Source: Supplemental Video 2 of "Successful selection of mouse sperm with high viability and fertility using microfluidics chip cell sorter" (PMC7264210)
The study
The authors pass mouse sperm through a cell sorter that separates cells on a microfluidic chip with pulsed air pressure instead of electric charge, then test sperm motility, in vitro fertilisation and embryo development.

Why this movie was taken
It shows a sample of sperm collected after sorting. Sperm are epididymal, from C57BL/6J mice. In the described protocol they were incubated 60 min in cTYH medium at 37 °C, diluted 50 times in mHTF fertilisation medium, and sorted by forward and side scattered light at about 400 events/s. The movie is a single greyscale panel with no fluorescent marker visible; the optics, frame interval and scale are not stated. The file carries no descriptive caption or label; the companion video shows sperm from a conventional flow cytometer, and the assignment here rests on file order and the text.

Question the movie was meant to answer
What is the state of the sperm after sorting, and do they move, and if so how?

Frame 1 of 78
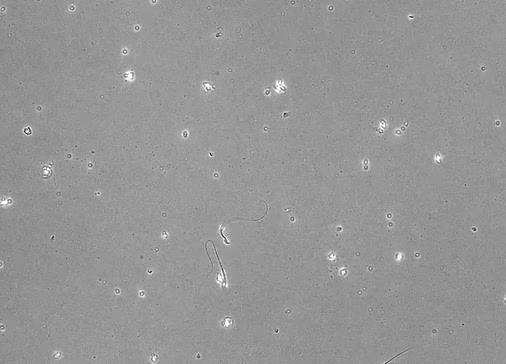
These are mouse epididymal sperm just out of a sorter, each a hook-shaped head carrying packed DNA and an acrosome, driven by a flagellum. In the flagellum, dynein motors slide the axoneme's microtubules against each other to make bends. Mitochondria wrap the midpiece, while glycolysis along the longer principal piece supplies much of the ATP. From other work, bicarbonate-driven cAMP signalling and calcium entry through CatSper channels support capacitation, which shifts sperm from shallow beating to deep, asymmetric, hyperactivated bends. The incubation in cTYH was probably meant to promote this. The movie asks whether the membrane, axoneme and energy supply survive sorting well enough for the sperm to beat.

The sample is now sparse: two sperm lie in view and part of a third flagellum enters at the edge. The upper sperm keeps its hooked head and a continuous tail, sharply bent probably near the midpiece–principal piece junction and curving again toward the tip. The lower one is folded into a hairpin farther along its tail, with a refractile body beside its head end, perhaps debris or a detached droplet. Such bends could be active hyperactivated strokes or fixed folds from osmotic or mechanical stress; only movement will distinguish them. The many small round bodies are probably debris, including shed cytoplasmic droplets.

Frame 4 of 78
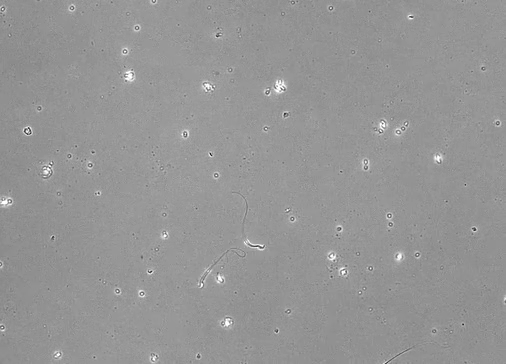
Both central sperm are beating under their own power: dynein is generating bends and the flagella still have ATP after sorting. The surrounding particles hold still, so flow is not carrying the cells. The upper sperm swings its head and reverses the curvature of its proximal flagellum while making net progress to one side, so its sharp bend was part of a stroke, not a fixed kink. Such deep bends with wide head swings resemble hyperactivation, but a few frames with no stated interval cannot establish asymmetry or beat frequency.

The lower sperm opens its distal hairpin into a broad loop and then bends again nearer the tip, so that fold was active too. Its front was a single line at first and now often shows as two parallel lines along the whole midpiece, longer than a folded-back head could reach, so this is probably the cell leaving the focal plane rather than an abnormal shape. It moves away from the refractile body, which stays put and so was not an attached droplet. The third flagellum's visible shaft barely moves.

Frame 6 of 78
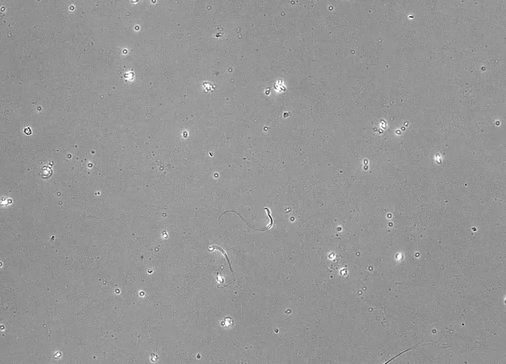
Both sperm keep beating but turn sharply, spending much of their flagellar force on reorientation rather than straight progress. The upper sperm swings its head through roughly a right angle, first straightening its midpiece and then curving it again, while an S-shaped wave occupies the principal piece. Its sharp bend near the midpiece–principal piece junction has the same sense before and after the turn. This one-sidedness fits the asymmetric beating of hyperactivation, where CatSper-mediated calcium entry probably biases dynein activity, but so few frames could simply catch the same phase of successive strokes.

The lower sperm curls into a deep U, then opens out with its bright end pointing the other way and its tail swept past the stationary refractile body. Its front is doubled in the U and single once it opens, with a compact head at the end, which fits a beat that tilts the cell in and out of focus and speaks against a folded head. The third flagellum's shaft remains essentially still.

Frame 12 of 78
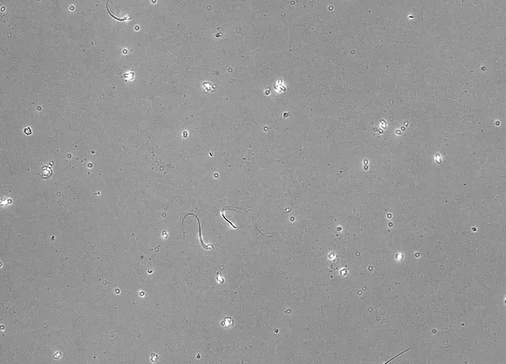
The two central sperm now differ in how flagellar work becomes movement. The upper sperm is free: its head swings through more than a right angle and ends nearly reversed, while the cell shifts toward its neighbour. The junction bend grows, relaxes as the midpiece straightens, then sharpens again with the same sense, which strengthens the case for hyperactivated-like asymmetry. Its tail slips in and out of focus, so the beat is three-dimensional.

The lower sperm bends into hoops and hairpins and reverses its proximal curvature, yet its head stays within a few hundredths of a flagellum length of one spot. Its head is probably held to the glass, so dynein's force pivots the cell rather than propelling it. In other work mouse sperm often attach loosely to the chamber by the head, and many pivot about that point (PMC4354980). Brief freezes of every cell at once are repeated frames, not pauses in beating.

Another sperm enters at the upper edge, bright end first, swinging and curving. The third flagellum's shaft stays still, though its thin tip fades, perhaps by leaving focus.

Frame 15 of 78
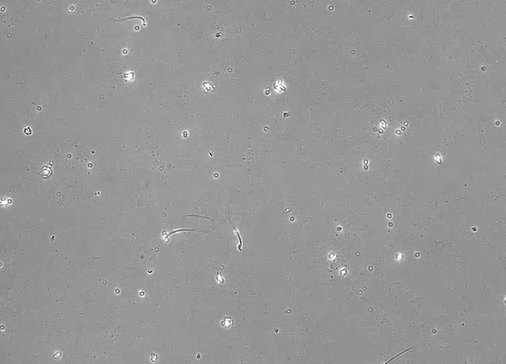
The lower central sperm now moves its whole body, so it has come free of the spot where its head was held and the attachment was brief. Its proximal flagellum coils into a deep C that turns the head, then opens with the head facing nearly the opposite way and well away from its earlier place, beside a stationary particle. The distal principal piece still folds back in a hairpin. Dynein is probably driving successive large bends along the axoneme, producing turns and side-to-side relocation more than steady progress.

The upper central sperm swings its midpiece one way and then back, shifting slightly. Its junction bend opens almost straight without clearly reversing, consistent with the one-sided beating suggested earlier, though intervening phases may be missed.

The sperm entering at the upper edge also swings its head and tail, making three visibly motile cells. The flagellum at the opposite edge remains nearly still, so motility varies among these sperm.

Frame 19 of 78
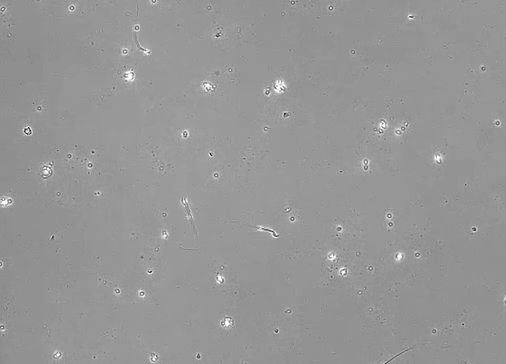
All three motile sperm are now turning flagellar bends into displacement, so dynein and its ATP supply still support propulsion after sorting. The lower central sperm reverses its head direction by folding sharply behind the midpiece, then pulls away from the particle, trailing a hairpin that opens toward the tip. The particle stays behind, which rules out lasting attachment. Its hooked head is single in mid-turn and looks doubled again afterward, supporting a focus effect over a folded head.

The upper central sperm swings through a strong junction bend, straightens and advances head first away from its neighbour, its midpiece ending with a slight curve to the other side. The strong bend keeps the earlier sense, so the beat looks unequal rather than strictly one-sided, again resembling hyperactivated asymmetry. The sperm from the upper edge moves farther into view while its proximal curvature switches sides repeatedly, with deep bends both ways. These cells may therefore differ in calcium-dependent waveform control, though rolling of the edge cell could produce the same appearance. The opposite-edge flagellum remains still.

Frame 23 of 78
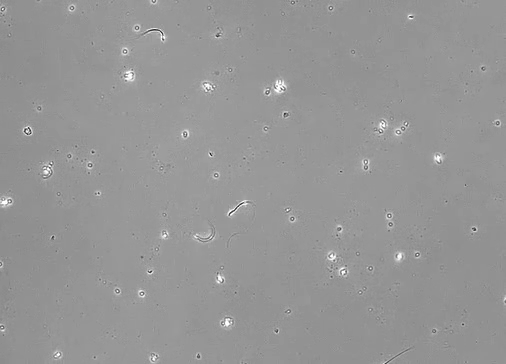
All three motile sperm keep beating, but large bends now mostly turn them rather than carry them straight ahead. The upper central sperm swings its head through well over a right angle and finishes pointing back toward its neighbour, with its principal piece sweeping round in a broad loop as it shifts across. Its midpiece curves clearly to the other side once, then the flagellum bends in the familiar sense again. The head's hook lies on the same side during both bends, so the cell has not rolled over between them. Dynein activity is genuinely switching sides, and the beat is two-sided, with its sharpest bends at the junction and broader opposite ones in the midpiece. That is still compatible with hyperactivation.

The lower central sperm coils into a C, bends the opposite way, nearly straightens, then coils again with its head apparently reversed. Alternating dynein activity on opposing sides of the axoneme could produce this switch, though rolling would look similar in this cell. The sperm from the upper edge also alternates curvature while gaining little ground. The fourth flagellum stays still, so motility remains uneven, though whether sorting caused that cannot be told here.

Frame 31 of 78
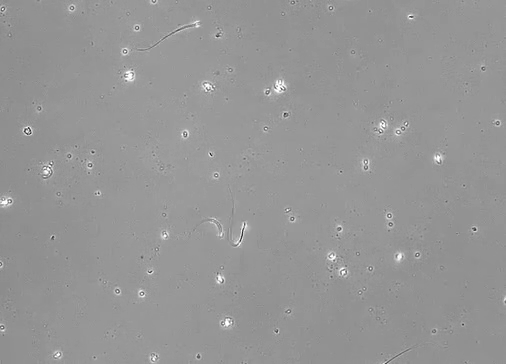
The motile sperm are now using their flagella in two ways. The sperm that came in from the upper edge gains ground head first, by roughly half its visible length, while its proximal flagellum bends to alternate sides before opening into a shallow S. Near-balanced two-sided dynein activity would let successive side thrusts largely cancel, leaving forward progress, which fits its earlier alternating beat.

The two central sperm mostly turn near each other. The lower one folds into a U, forms a deep S with a hairpin in its principal piece, then swings its head to the opposite side. The upper one repeatedly reorients its head, straightens, then bends sharply into a J behind its midpiece. Its neighbour's tail loop comes close to its head, but both keep changing shape independently, so I see no sign of binding. Their deep bends remain compatible with hyperactivation, without proving capacitation. The fourth sperm's shaft stays still, though its faint tip shows again.

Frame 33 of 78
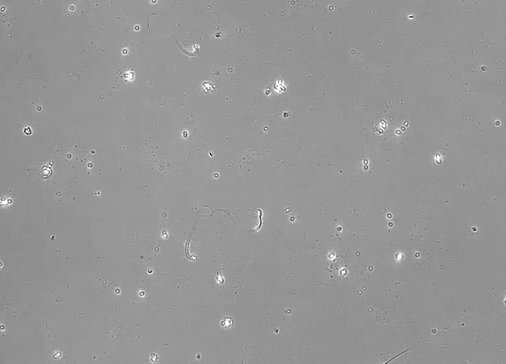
The two central sperm drive themselves apart, their heads ending roughly three times farther from each other, which supports the earlier view that they were not bound, although their faint tails still overlap in projection. The upper sperm opens its J to nearly straight, even slightly opposite, then bends sharply behind the midpiece in the same sense as before. This fits the unequal two-sided beat, in which calcium probably biases dynein activity toward one side of the axoneme. The lower sperm swings its head away and reverses the curve of its proximal flagellum.

The sperm from the upper edge leaves its shallow S, arches into a cane shape that turns its head by roughly a right angle, then bends deeply the other way and gains little ground. My contrast between this cell as a steady swimmer and the central pair as turners therefore now looks too firm: one cell can make both shallow and deep bends. Several beats may pass between frames, so rhythm remains unknown. The fourth sperm's shaft stays still.

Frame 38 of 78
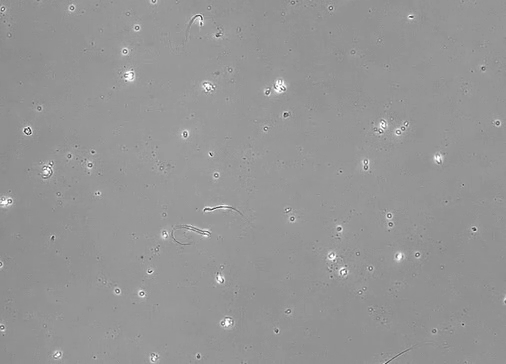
All three motile sperm keep switching between propulsion and turning, so their separation in the last note was only temporary. The upper central sperm turns by about a right angle through another sharp bend behind the midpiece. The bend then opens into a shallow arc as the cell travels head first toward its neighbour, ending with the two heads close again. The surrounding particles do not drift, so its own beat carries it.

The lower sperm coils mostly toward one side, arches the other way once, then resumes the first sense as a hairpin in the principal piece with its head reversed. This resembles the unequal beat proposed for its neighbour, probably from calcium-biased dynein activity, though rolling could mimic it.

The sperm from the upper edge moves forward as its flagellum flattens to nearly straight. Deep bends to opposite sides then swing its head around, reinforcing that one cell can mix both modes. The fourth flagellum stays still.

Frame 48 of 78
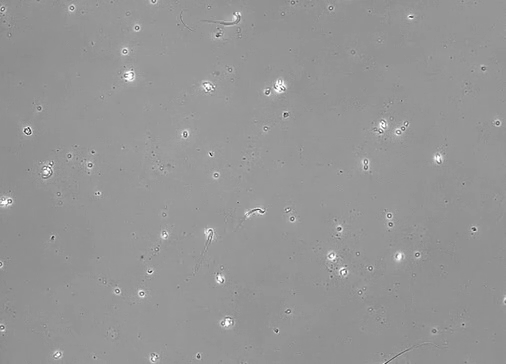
The two central sperm cross and then drive themselves apart, the upper one turning its swimming direction nearly around. They overlap briefly as both bend hard, then separate to about two and a half times their earlier head spacing, with no sign of binding. The upper cell's front flagellum alternates deep bends to one side with shallower ones to the other, then carries the head away from its neighbour. This supports the unequal two-sided beat, where each deeper stroke probably adds to the turn.

The lower sperm folds into a narrow hairpin, curls into a U, reaches a stationary particle, reverses and leaves it in place. Its outline doubles and blurs while bending, so it probably rolls or tilts out of focus.

The upper-edge sperm repeatedly swings its head out of view and back, gaining some ground sideways along the edge; the faint separate arc is probably its distal tail. The fourth shaft stays still, suggesting an inactive axoneme or attachment.

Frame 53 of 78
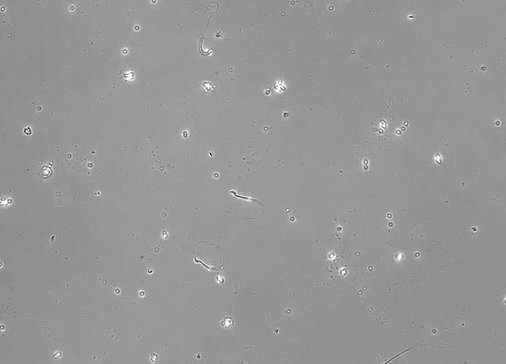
The lower central sperm now appears to carry a bend along its flagellum. A sharp arch behind the head seems to shift into a hairpin in the principal piece and then toward the tip, while the midpiece straightens. This is what base-to-tip spread of dynein activity would produce, though different beats could look like this if the frames are far apart. The head reaches the stationary particle without displacing it. A new bend in the same sense then swings the head away, leaving the tail in an almost closed loop. These repeated one-sided bends turn the cell through nearly a full circle, resembling hyperactivation.

The upper central sperm bends to both sides, but bends of one sense dominate and its head ends reversed, again fitting an unequal beat.

The upper-edge sperm turns away from the edge and swims into view, its tail now continuous with the faint arc, which supports my earlier identification. The fourth shaft stays still.

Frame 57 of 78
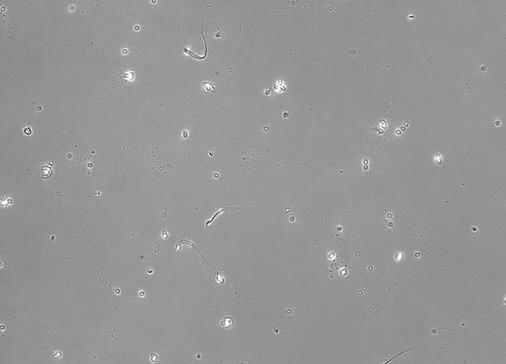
The lower central sperm now bends to alternate sides, so my emphasis on repeated one-sided bends was too strong. A shallow curve one way gives way to a U in the other. That U seems to move toward the tip as the midpiece straightens and the head shifts away from the stationary particle, and a new arch of the first sense then forms behind the head. This fits dynein activity switching sides at the base while the older bend travels on, although rolling or missed beats could mimic it.

The upper central sperm nearly reverses its head direction, then advances head first, roughly halving the distance between the two heads. Its deeper bends, behind the midpiece, still share one sense and the opposite ones are shallower, supporting the unequal beat.

The upper-edge sperm alternates deep bends, ending in a J, and mostly swings in place. Despite such vigorous beating in three cells, the fourth shaft stays still.

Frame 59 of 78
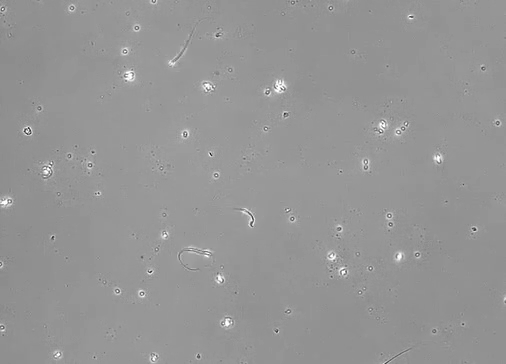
The lower central sperm is again alternating dynein activity and passing bends toward the tip. Its arch behind the head gives way to a C of the opposite sense; the midpiece then nearly straightens while that curvature lies farther back in the principal piece, and the head swings round and ends facing nearly the other way. This strengthens the case for a travelling bend, though an unseen beat or a roll between frames remains possible.

The upper central sperm reverses its head with a hairpin behind the midpiece, then forms a clear arc to the other side. That second bend is deeper than a shallow recovery stroke, so the unequal beat I described is variable. Its hook lies on the same side of the head before the hairpin and during the opposite arc, so rolling is an unlikely explanation and dynein activity has probably switched sides.

The upper-edge sperm opens its J to nearly straight and advances head first by roughly a quarter of its visible length. Its head changes from compact and dark to bright, consistent with rolling or tilting. The fourth shaft stays still.

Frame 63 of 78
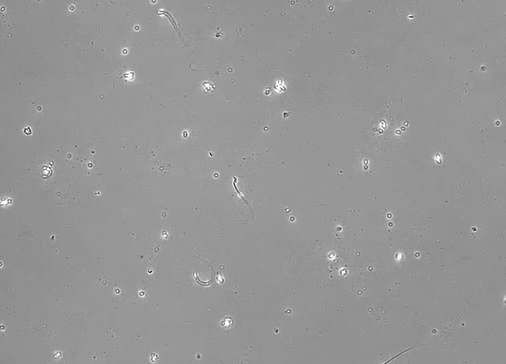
The lower central sperm keeps up its large bends, which turn it through about three-quarters of a circle. An arch behind its head is followed by a nearly straight midpiece with a loop of the same sense in the principal piece, then by a fresh U behind the head, again of that sense. No opposite bend is seen here, but the frame just before the new U is an exact repeat of the one before it. In the preceding cycle the opposite curve fell at that stage, so it was probably not recorded, and these frames do not show a switch to one-sided beating. The stationary particle is approached but not moved.

The upper central sperm alternates sides while its head swings back and forth, and the two heads end about twice as far apart. The upper-edge sperm foreshortens sharply, showing that its beat leaves the focal plane, then bends to opposite sides with its head back toward the edge; a faint detached arc is probably its tail tip. The moment in which all three appear frozen is that repeated frame, not a pause in beating. The fourth shaft stays still.

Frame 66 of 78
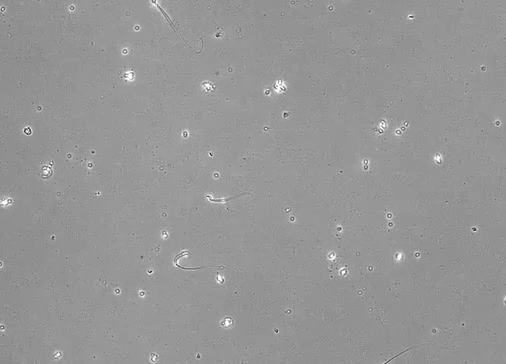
The upper central sperm folds and reopens at the midpiece–principal piece junction, using one extreme bend to redirect itself. From nearly straight, it snaps into a hairpin with a stiff midpiece and an S-curved principal piece, then opens to a shallow curve of the opposite sense, its head turned toward the side. Hairpins at this junction can be fixed defects in osmotically stressed sperm; this one reverses, so it is probably dynein-driven and the junction remains flexible.

The lower sperm opens its U, arches shallowly to the other side, then bends deeply in the original sense as its front moves away from the stationary particle. This fits an unequal two-sided beat, in which dynein drives the deeper bend toward one side of the axoneme, though rolling remains possible.

The upper-edge sperm straightens and its head reaches the field edge, while a hook at its continuous tail tip supports identifying the detached arc as tail. The fourth shaft stays still.

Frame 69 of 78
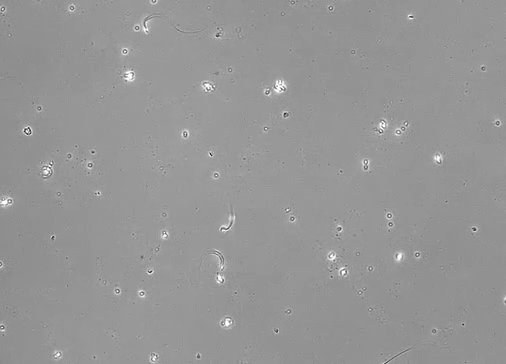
The lower central sperm now shows the bend cycle most clearly: its dynein activity appears to switch sides at the base while the earlier bend moves toward the tip. The U behind its head becomes a straight midpiece with a hairpin in the principal piece. That gives way to a small loop near the tip and a shallower opposite curve behind the head, before a deep arch of the original sense forms. This supports the unequal two-sided beat, though missed strokes or rolling remain possible. The head ends pointing downward against the stationary particle, which does not move.

The upper-edge sperm, fully in view again, repeats the pattern: a proximal curve is followed by an S, with a new opposite bend near the head.

The upper central sperm bends to both sides as it advances head first toward its neighbour, closing their head spacing by about a third; its tail fades as it leaves focus. The fourth shaft stays still.

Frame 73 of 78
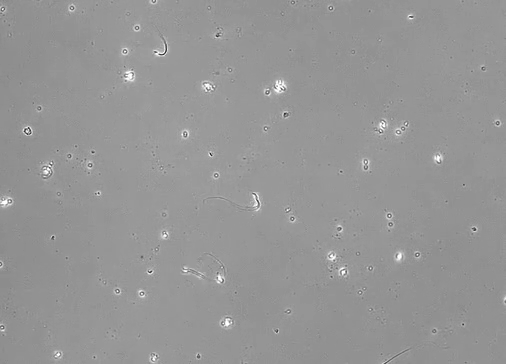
The sperm carry on a regular beat, which suggests that the dynein switching cycle is still coordinated after sorting. The lower central sperm repeats the cycle described last time. Its arch behind the head becomes a straight midpiece with a hairpin in the principal piece, then a weaker opposite bend forms near the head, and the original arch and hairpin return three frames later. The same arch has come back about every three frames since early in the movie, so this rhythm is not new. Each pass turns the cell, here by roughly a quarter circle, as it swings its head past the stationary particle.

The upper central sperm also goes from a sharp junction bend to a straighter front, an opposite arch and the sharp bend again, though over the whole movie its cycle averages slightly less, about 2.7 frames. It turns away from its neighbour, more than doubling their head spacing. The upper-edge sperm regains its J after three frames, with little net progress, but its rhythm over the movie is less clear. The similar cycles may reflect similar beat rates, but sparse sampling could create them. The sharper bends of one sense in both central sperm resemble hyperactivation. The fourth shaft stays still.

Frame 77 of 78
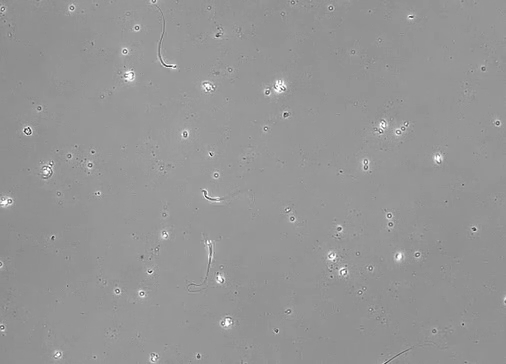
The regular beat holds for another cycle, most clearly in the lower central sperm, so dynein switching still appears coordinated. From its straight midpiece and principal-piece hairpin, it bends the opposite way near the head, then curls into a C of the original sense. That bend lies farther back three frames after the earlier hairpin and ends as a loop near the tip, while a shallow opposite curve follows the head. The cycle turns the head by about a quarter circle, away from the stationary particle.

The upper-edge sperm regains its J after three frames too, then bends deeply the other way as its head moves inward. The upper central sperm advances about half a flagellum length, roughly halving the head spacing. After three frames it shows a shallower arch rather than the sharp junction bend, as expected if its cycle is slightly shorter and each look catches a different stage; a clear opposite bend follows. Its two-sided beat continues, so this does not show a change in its bias. The fourth shaft stays still. Three of four visible sperm are vigorously motile; their mixed waveforms resemble hyperactivation without proving capacitation.

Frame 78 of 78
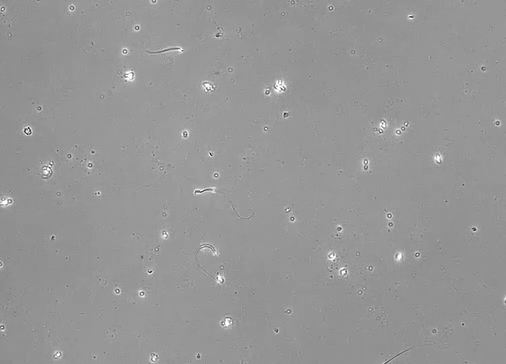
The lower central sperm starts another bend cycle on schedule, supporting coordinated dynein switching to the end. With the old bend still a loop near the tip, its shallow front curve is replaced by a deep arch of the same sense as that loop, swinging the head from facing up to facing sideways and down. Its distal tail now overlies the stationary particle, which does not move.

The upper central sperm flattens the bend behind its head and gains a little ground head first, while strong curvature appears in its distal principal piece, compatible with a bend passing toward the tip. The upper-edge sperm opens its deep curve into a shallow S, and its visible length roughly halves, so its distal tail probably leaves the focal plane in another three-dimensional stroke.

The fourth shaft stays still. Three of four visible sperm thus remain motile after sorting; this small sample cannot give a motility rate or prove fertilising ability.

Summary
Mouse sperm swim when dynein slides axonemal microtubules, using ATP from midpiece mitochondria and principal-piece glycolysis; calcium and cAMP signalling tune the waveform (known from other work). The frame interval is unstated, so times are frame numbers; five frames (7, 10, 13, 16 and 62) repeat the one before and are not pauses in beating.

At frame 1, two central sperm and part of another flagellum were in view. By frame 4 both central cells were beating among particles that did not drift. Over frames 6–12 the lower one pivoted about a head held in one spot, then swam free by frame 15, probably after a brief attachment. By frame 12 a further motile sperm had entered at the upper edge. Through frames 15–38 all three mixed deep bends that turned the head with short head-first advances. The central pair crossed and separated by frame 48 without sign of binding.

The lower sperm appeared to pass bends toward its tip, most clearly in frames 53–59 and 66–78, and its bend shapes recurred about every three frames from early on. The upper cell also beat rhythmically, with bends that were often unequal, but variably so. Both central heads ended within a tail length of their starting places. The fourth sperm's shaft stayed still.

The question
The movie answers this partly. It clearly shows that some sorted sperm keep a working axoneme and energy supply: three of the four visible cells beat vigorously and move themselves (frames 4, 19, 31, 57 and 77). They move mainly by deep, turning, three-dimensional strokes, with intermittent head-first progress (frames 23, 38, 63 and 69–78). This resembles hyperactivation but does not prove capacitation.

The fourth shaft is still throughout, and whether that cell is dead, stuck or quiescent cannot be told. Four cells, no time or length scale and no unsorted control in this movie mean that motility rate, speed, sorting damage and fertilising ability remain unanswered. The companion video shows a single sperm whose flagellum beats while its head stays in place, so it offers no comparison of swimming.

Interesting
1. The upper central sperm bends to both sides, often sharply at the midpiece–principal piece junction one way and more broadly along the midpiece the other way (frames 3, 21, 43, 58–59 and 77). Its hook lies on the same side of the head whenever it can be resolved, so rolling is unlikely to explain this; I am fairly sure of the two-sided beat and unsure what sets its inequality. Calcium-dependent dynein bias is one possibility. The other two heads are too blurred to exclude rolling, which other mouse sperm do in step with the beat (PMC4354980). High-speed three-dimensional tracking with calcium imaging, in wild-type and CatSper-null sperm, would test this.

2. Vigorous beating gives the central sperm little net displacement: each head sweeps well over ten flagellum lengths of path yet ends less than one from its start (frames 1 and 78). This could be hyperactivated turning, surface trapping, as the brief head attachment hints (frames 6–12), or stress from handling. The small displacement is fairly certain, its cause is not. Tracking sorted, unsorted and non-capacitated sperm in shallow and deep chambers, including viscous medium, would separate these.

3. Bend shapes recur about every 2.9 frames in the lower sperm and 2.7 in the upper one across the whole movie, while the upper-edge cell's rhythm is unclear. The recurrence is certain, but whether it is the true beat is not, because sparse sampling can alias a faster rhythm. Hyperactivated mouse sperm in other work beat at about 3.7 Hz (PMC4354980), which would fit if this movie holds roughly ten frames per second. Recording at several hundred frames per second would give true frequencies.

